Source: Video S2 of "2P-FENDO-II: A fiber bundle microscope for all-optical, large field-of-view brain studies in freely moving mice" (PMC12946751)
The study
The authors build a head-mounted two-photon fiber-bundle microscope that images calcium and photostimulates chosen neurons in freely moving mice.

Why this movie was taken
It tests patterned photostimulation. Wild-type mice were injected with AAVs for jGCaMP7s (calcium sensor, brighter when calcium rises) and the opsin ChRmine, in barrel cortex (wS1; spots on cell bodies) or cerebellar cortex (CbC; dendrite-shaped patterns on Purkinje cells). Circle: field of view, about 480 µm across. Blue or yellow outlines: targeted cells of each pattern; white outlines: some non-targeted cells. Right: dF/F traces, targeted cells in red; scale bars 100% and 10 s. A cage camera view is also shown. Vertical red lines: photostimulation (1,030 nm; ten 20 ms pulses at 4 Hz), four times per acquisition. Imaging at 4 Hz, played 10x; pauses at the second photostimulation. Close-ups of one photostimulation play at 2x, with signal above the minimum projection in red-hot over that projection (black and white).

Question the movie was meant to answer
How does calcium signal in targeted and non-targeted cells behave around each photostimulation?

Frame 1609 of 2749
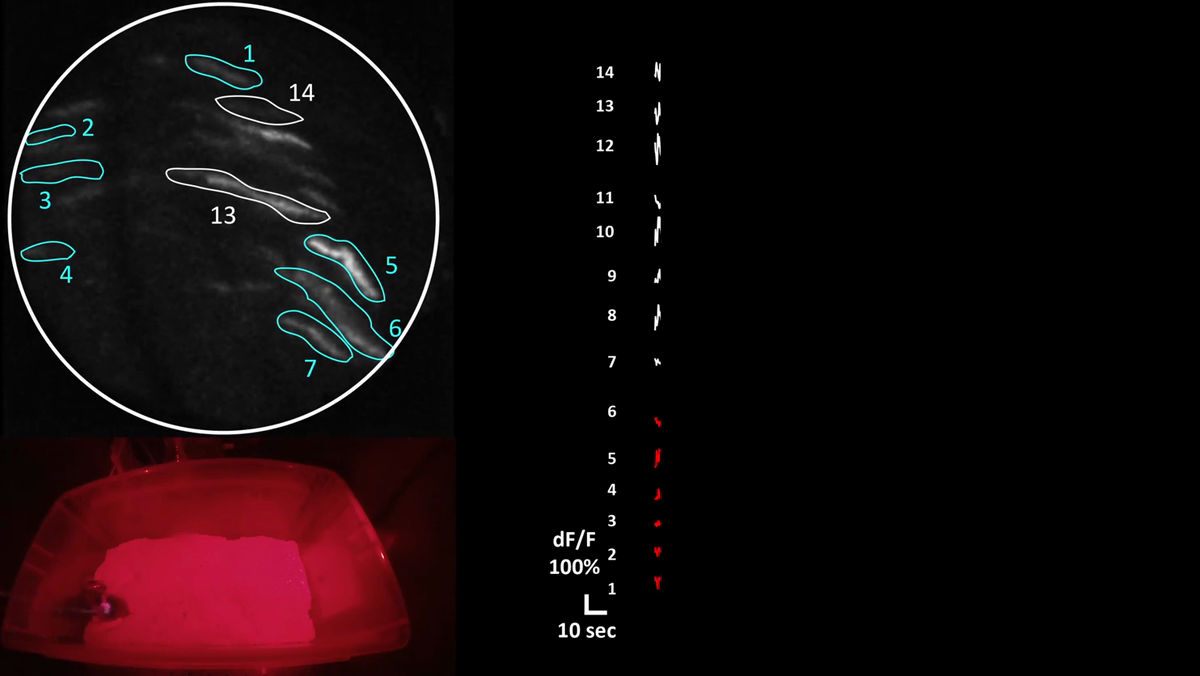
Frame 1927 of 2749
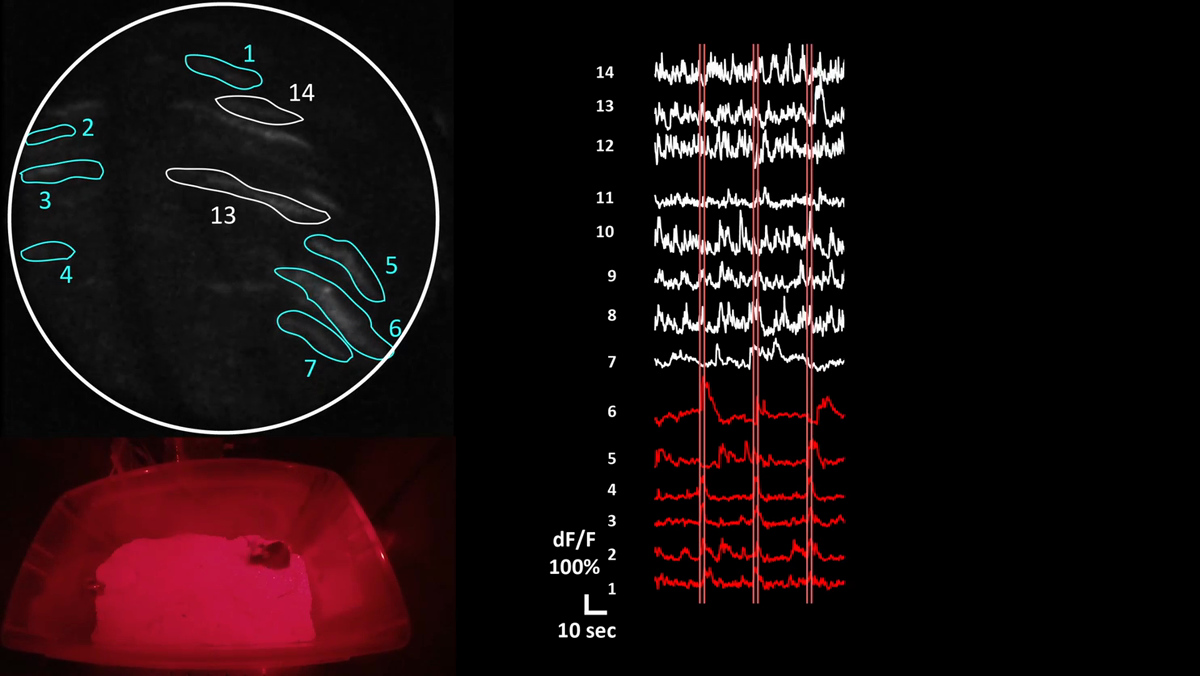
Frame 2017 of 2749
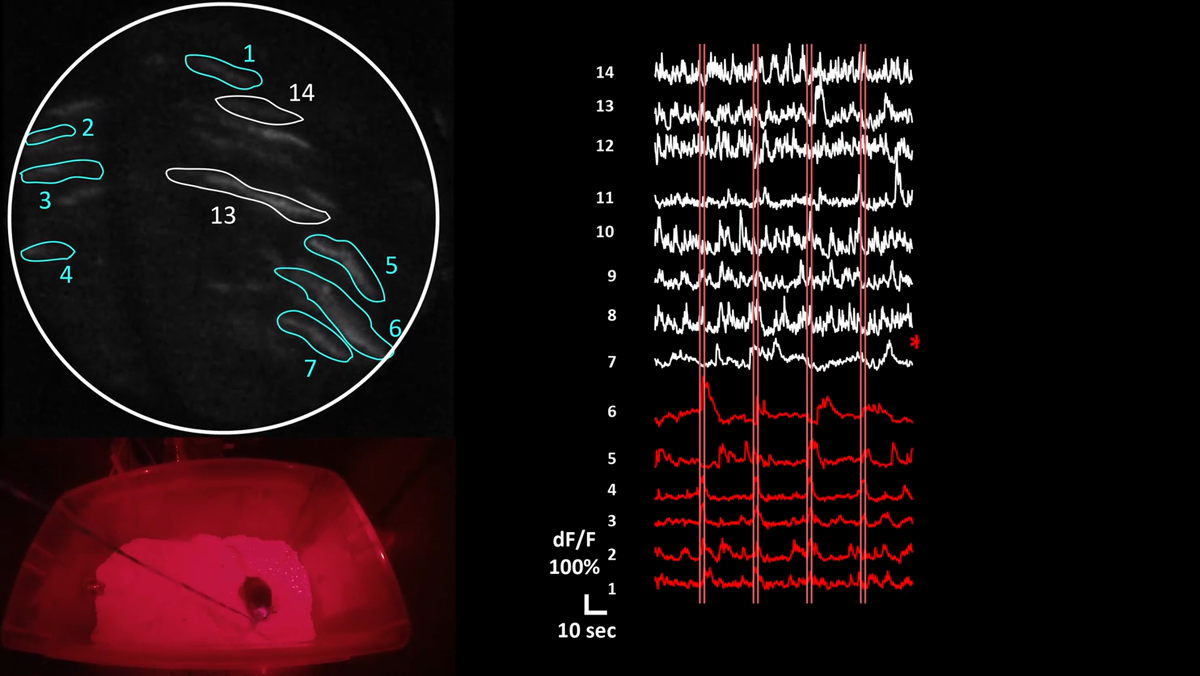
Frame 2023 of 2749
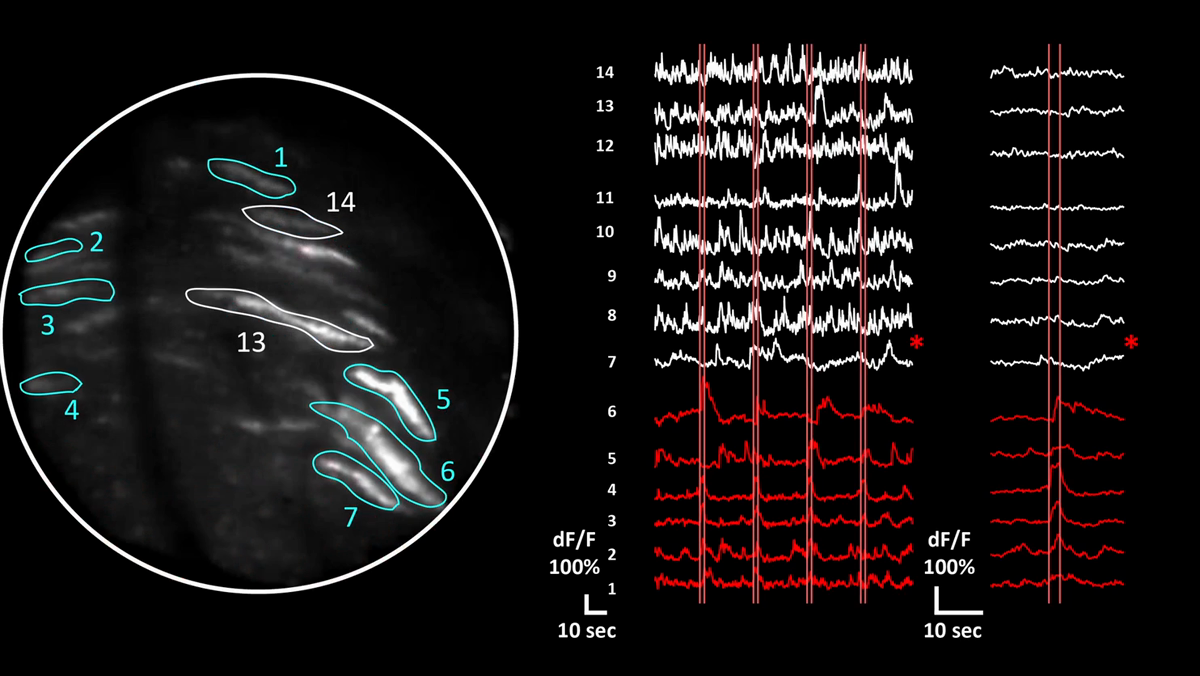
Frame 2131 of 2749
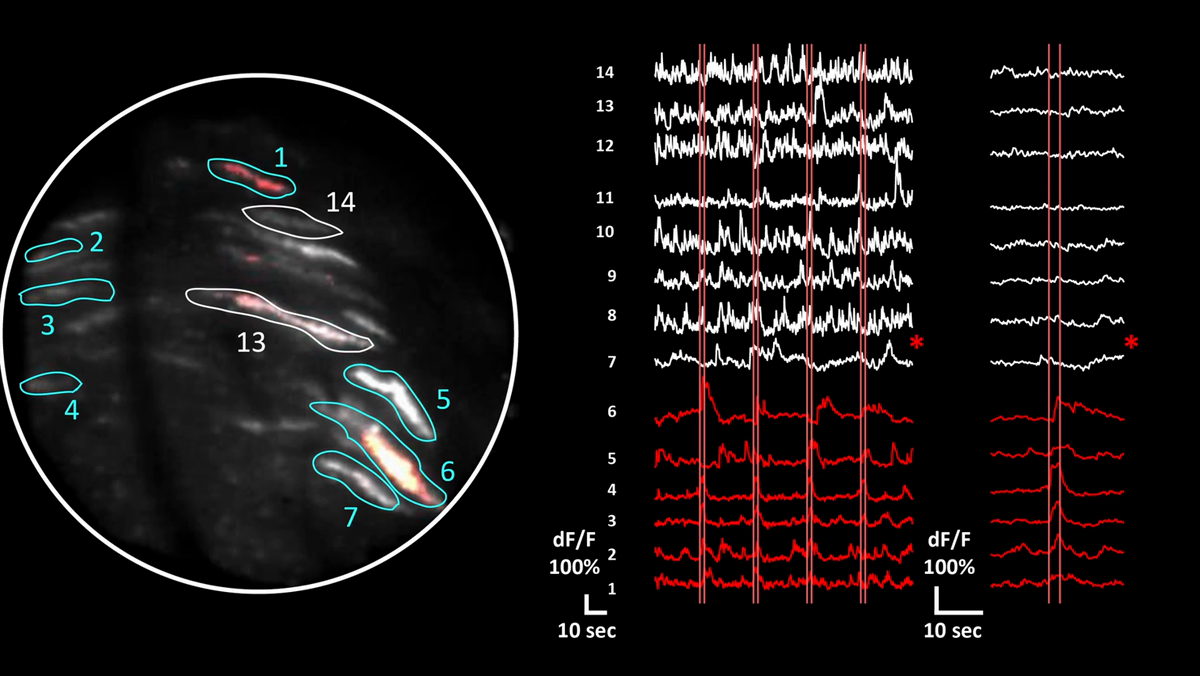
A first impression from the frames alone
The same light train gives long, brief, absent or weak calcium responses in one dendrite. Seen: 6 rises about 200% dF/F for about 8 s at train 1, briefly at train 2, not until about 2 s after the light at train 3, and weakly but for about 10 s at train 4. Dendrite 4 steps up almost equally each time, so delivery of light did not fail for the whole pattern. Known: Purkinje dendrites can produce regenerative calcium spikes and plateaus. Inference: 6 may sit near a threshold set by membrane state, recent climbing-fibre input or inhibition. Local focus shift and ongoing activity are alternatives, and there are only four trials.

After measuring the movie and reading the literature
Dendrite's unequal light responses are mostly analysis effect
The plotted curve for one light-targeted cerebellar dendrite differs greatly between four identical light trains, but the images show a similarly bright, seconds-long flash after each of the four, one of them late, and the unequal curve can be imitated by subtracting two background signals as the authors' software did.

The reader saw one targeted Purkinje dendrite, number 6, answer four identical light trains in four ways. The plotted curve does show that, and Figure 3E prints it.

Missing first: without the 4 Hz originals, voltage recording or channel block, no mechanism can be tested here, and the opsin-free comparison failed.

The images disagree with the curve. A bright core inside the outline flashes after 4 of 4 trains, with peak dF/F 2.86, 3.24, 2.76 and 2.93. Train 4, weak in the curve, is full size. Train 2, brief in the curve, lasts about 11 s at my main threshold, though it breaks in two at a higher one. What survives is train 3: dark during the light, then bright several frames later.

Why? Curves 5 and 6 move oppositely (about -0.55) while their pixels move together (0.44-0.49). The Methods state two global background components in CaImAn. I fitted the displayed frames that way: raw peaks 63, 78, 52, 60 became 47, 20, 30, 29, resembling the plotted 148, 55, 89, 55, and the 5-6 correlation became -0.92. Zero or one background did not do it; three lost the match. This is a stand-in for the authors' run, and its frame-by-frame fit to trace 6 is moderate (0.52-0.62). In pattern 2, 3 of 3 large core events are absent from plotted trace 6. The large-to-weak series is therefore mostly an extraction effect, at 0.88.

Is the rest a threshold phenomenon? Similar peaks with variable onset would fit, and light-triggered regenerative dendritic spikes are known in slices (PMC8042043). Several results count against it. The whole outline varies as much as dendrite 4 (CV 0.17 each); constancy holds only in a core chosen from one event. The outline contains a second active streak that answers first on trains 1 and 2, barely on 3 and 4. The core also fired 2 times unlit in pattern 2, so the single late event may be spontaneous, with about 0.10 chance per 7 s window. Yet in pattern 1 no core event fell outside the four train windows, so light probably triggers most of them.

Sideways motion, spill from dendrite 5 and light failure (5 of 5 other targeted dendrites, 1-5, rise on train 3) are unlikely. Focus was not measured.

Seen: plot and pixels disagree; one late response in four. Inferred: background subtraction as cause. Untested: regenerative mechanism. Claims cover one dendrite outline in one mouse.

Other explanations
- Train-3 event is spontaneous (0.55). For: 2 unlit core events in about 130 s in pattern 2 give about 0.10 chance of an onset in any 7 s window; untargeted dendrite 13 rises at 1896-1901 with it. Against: 0 core events outside the 4 train windows in pattern 1. 'Unlit' events could also be delayed effects of nearby stimulation: untested.
- Several cells in one outline (0.6, contributory). NMF separates the core from a lower-right streak that lights first on trains 1 and 2 and barely on 3 and 4. So part of the trial difference may be which cell answered.
- Optical spill from dendrite 5 into the core: 0.05; slope 0.105 in 49 quiet frames, far too small.
- Lateral motion 0.03. Focus change 0.07, not measured directly; the small spot in 6 stays visible.
- Light failure on train 3: 0.03; targeted dendrites 1-5 all rise (5 of 5).
- Display clipping making peaks equal: 0.15; at most 4% clipped in pattern 1, up to 13% in pattern 2, and brightness tertiles differ by up to about 40% between trains.

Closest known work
Nearest for biology: PMC8042043 (opened, passages). ChR2 excitation of Purkinje cells in slices triggers regenerative dendritic calcium spikes above a light-power threshold. Same: opsin-driven, threshold-like dendritic calcium. Differs: slice, short pulses, graded power, averaged trials, no seconds-long event. What would be left as new: a seconds-long event of similar peak in a freely moving mouse, 1 dendrite outline, 4 trains; mechanism untested.
Nearest for the artefact: PMC8815790 (opened, passages). Unmixing of neighbouring traces, CNMF among methods compared, contamination and failed traces discussed. Left as new: only this instance.
- PMC4158287 (opened, passages): awake climbing-fibre events vary across identical sensory stimuli; far shorter.
- PMC6120752 (opened, passages): inhibition gates climbing-fibre calcium; no dendritic photostimulation.
- PMC7771959, PMC6107665: abstracts only.

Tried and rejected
- First trace digitisation read wrong rows, discarded; the per-train table of a check has gaps at the red lines, so peaks come from a check.
- Lateral motion, light failure and spill from dendrite 5 rejected.
- Duration comparison with the opsin-free clip unusable: events up to 61 s, picture jumps.
- 'Event size is unusually constant' for the whole outline: not supported (CV 0.17, same as dendrite 4).
- Earlier count of 7 frames for train 2 included the frozen pause twice; corrected to 6.
- Background fits with 0, 1 and 3 components did not reproduce the plotted pattern.
- The corner red square stays on too long after the pause; plotted lines and trace tip used.
- Searches 15, 16, 28, 29, 34, 35 found no paper on seconds-long opsin-triggered Purkinje dendritic events; not exhaustive.

